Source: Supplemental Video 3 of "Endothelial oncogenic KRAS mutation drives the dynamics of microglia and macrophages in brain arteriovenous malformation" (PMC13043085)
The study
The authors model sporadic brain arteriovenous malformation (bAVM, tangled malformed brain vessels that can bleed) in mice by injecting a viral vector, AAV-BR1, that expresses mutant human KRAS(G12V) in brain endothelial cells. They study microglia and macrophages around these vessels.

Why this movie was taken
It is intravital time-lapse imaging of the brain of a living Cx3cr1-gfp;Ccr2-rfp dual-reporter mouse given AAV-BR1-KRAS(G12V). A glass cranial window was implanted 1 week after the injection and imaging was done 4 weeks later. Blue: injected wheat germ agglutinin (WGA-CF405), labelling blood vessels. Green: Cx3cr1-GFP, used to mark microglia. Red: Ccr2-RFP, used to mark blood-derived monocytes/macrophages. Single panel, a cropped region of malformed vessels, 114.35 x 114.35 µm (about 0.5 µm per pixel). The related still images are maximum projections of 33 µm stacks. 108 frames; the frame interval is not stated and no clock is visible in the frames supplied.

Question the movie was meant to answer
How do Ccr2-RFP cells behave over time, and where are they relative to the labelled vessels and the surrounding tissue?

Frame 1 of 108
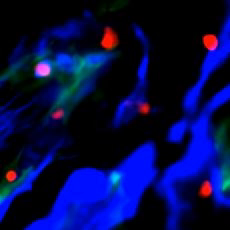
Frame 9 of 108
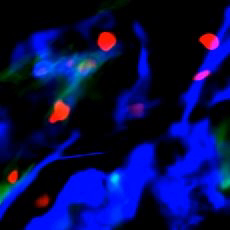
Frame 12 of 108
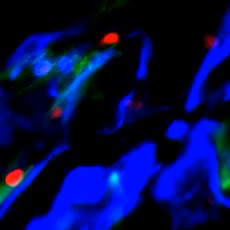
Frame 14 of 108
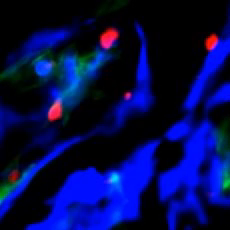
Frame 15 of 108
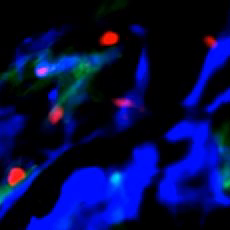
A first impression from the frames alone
Ccr2-RFP signal changes sides at the fine vessel and stays mostly on the tissue-facing side. Early RFP mostly overlaps WGA (1, 4, 9, 16). From frame 34 the bulk lies outside the label on the band side and covers about twice the area (34, 46, 52, 71, 79, 108), while earlier measurement found the WGA unchanged. This is the best candidate for extravasation here. The signal also spreads back over the label and retracts (59, 74, 85, 97), so it is not clean one-way crossing. One cell that crossed, a recruited second cell, or a cell rounding the outside wall all fit. No single cell is followed through the wall.

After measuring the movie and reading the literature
Blood cell shifts across a malformed vessel's wall
At one spot in one movie, red-labelled blood monocyte signal at a malformed vessel's wall comes to extend over its brain-facing edge within about 30 frames and stays there; the source paper already reports this as a cell leaving the vessel, though no depth data prove it.

What cannot be tested comes first: the movie has no depth, so whether this cell is ever inside or outside the vessel is not shown, and no cell is followed through a wall.

What is seen is a lasting change at one of four measured red loci, in the only time-lapse. Ccr2-RFP signal reaches the tissue-facing side of the fine WGA structure in 2 of 24 early frames, 4 of 9 in the transition, and 73 of 75 from frame 34. The centroid moves about 6 um, stepping at frame 28. The tissue-facing WGA edge moves no more than about 1 um, and the other three loci show no such step.

Part of the first reader's description fails. The bulk does not leave the label: on average 61-74% of late signal still lies over WGA. Its 'retractions' are not reliable either, since every red cell flickers from frame to frame.

Which side is blood? The authors' Fig 3H labels the dark gap 'Vessel lumen' and treats the fine structure as its wall. Brief red objects appear 9-10 times in the dark area outside my approximate tracing of that boundary and never in the smaller dark area inside it, but p is 0.010-0.057 and the tracing came after seeing them. Brief red also appears on labelled structures inside. The gap being lumen is a reasonable inference, no more.

A monocyte leaving the vessel at about frames 25-35 remains the best single explanation, near 40% for one cell and 50% counting a crossing by one of two. Several measurements count against a clean crossing. Early signal is 89-98% on the wall label, so a start in the open lumen is mostly not seen. Total red rises 2.4-fold, against 5-15% elsewhere. Lumen-side signal remains in 28 of 75 late frames. The lumen-facing WGA edge is unsteady, and the two sides do not trade signal frame by frame. A second cell, a cell always outside the wall, or a depth change could each contribute. Cause, including any role of mutant endothelium or microglia, is untested.

The finding is already in print: Fig 3H arrows this locus, the text says extravasation was captured, and the video legend says the same. Figs 6 and 8 and Supplemental Figs 2 and 3 add no other time-lapse. Related work counts Ccr2+ cells in another bAVM model (PMC10197785) and notes that myeloid cells linger beneath the endothelium when leaving vessels (PMC7662115). What is left as new is a measurement of one published event and its limits.

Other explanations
Mutually exclusive with the single-cell crossing (40%):
1. Two cells, one arriving or already abluminal (25%). For: RFP rises 2.4x, both sides occupied in 27 of 75 late frames, two weak spots in the frames 1-12 average. Against: separate components in only 8 of 108 frames.
2. One cell crawling round the outer wall or in the perivascular space throughout (20%). For: signal is on the label from frame 1, and nothing gives depth. Against: it starts toward the edge facing the gap where brief red objects pass, weak evidence.
3. Local depth or focus change (10%). For: brighter RFP, unsteady lumen-facing WGA edge. Against: stable tissue-facing edge and mean WGA; area correlation with the other cells -0.09 to 0.16.
4. Noise or image processing alone (5%). It likely explains single-frame lobes; it does not explain a change lasting 75 frames.

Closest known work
PMC13043085 (source, opened): same locus, event and reading. What is left as new is only the measurement and its caveats.
PMC10197785 (opened in passages): Alk1-deleted mouse bAVM with the same Ccr2-RFP/Cx3cr1-GFP reporters; Ccr2+ cells in lesions are counted; no live crossing in the passages read.
PMC7662115 (opened in passages): monocyte extravasation filmed in cremaster venules; states that extravasating myeloid cells spend long periods between endothelium and its basement membrane, which would make lingering at the wall a known behaviour. Different organ and stimulus.
PMC7753044 (opened in passages): two-photon imaging of neutrophils leaving and re-entering brain vessels after LPS; different cell and trigger.
PMC7738876 (opened in passages): CCR2-RFP monocytes in brain perivascular space in neuropathic pain, by confocal images.
PMC5097435 (search opening only, not opened): monocyte entry into stroke brain.

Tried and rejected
Drift (<=0.4 px blue). Moving tissue-facing WGA edge (<=2 px). Shared focus change. Red threshold choice. Repeated frames. Frame-to-frame handover: no correlation. Reversible crossing at 59, 74, 85, 97: not separable from flicker. First gap-versus-tissue count (5 vs 0) had unequal areas and hand-drawn masks; redone wider, 9-10 vs 0, p 0.010-0.057, and downgraded to weak support. An earlier mask wrongly included a resident cell. My first 'confirmed' is narrowed because most late RFP is still over the label. The top-right RFP cell leaves its post after frame 29: a separate event.

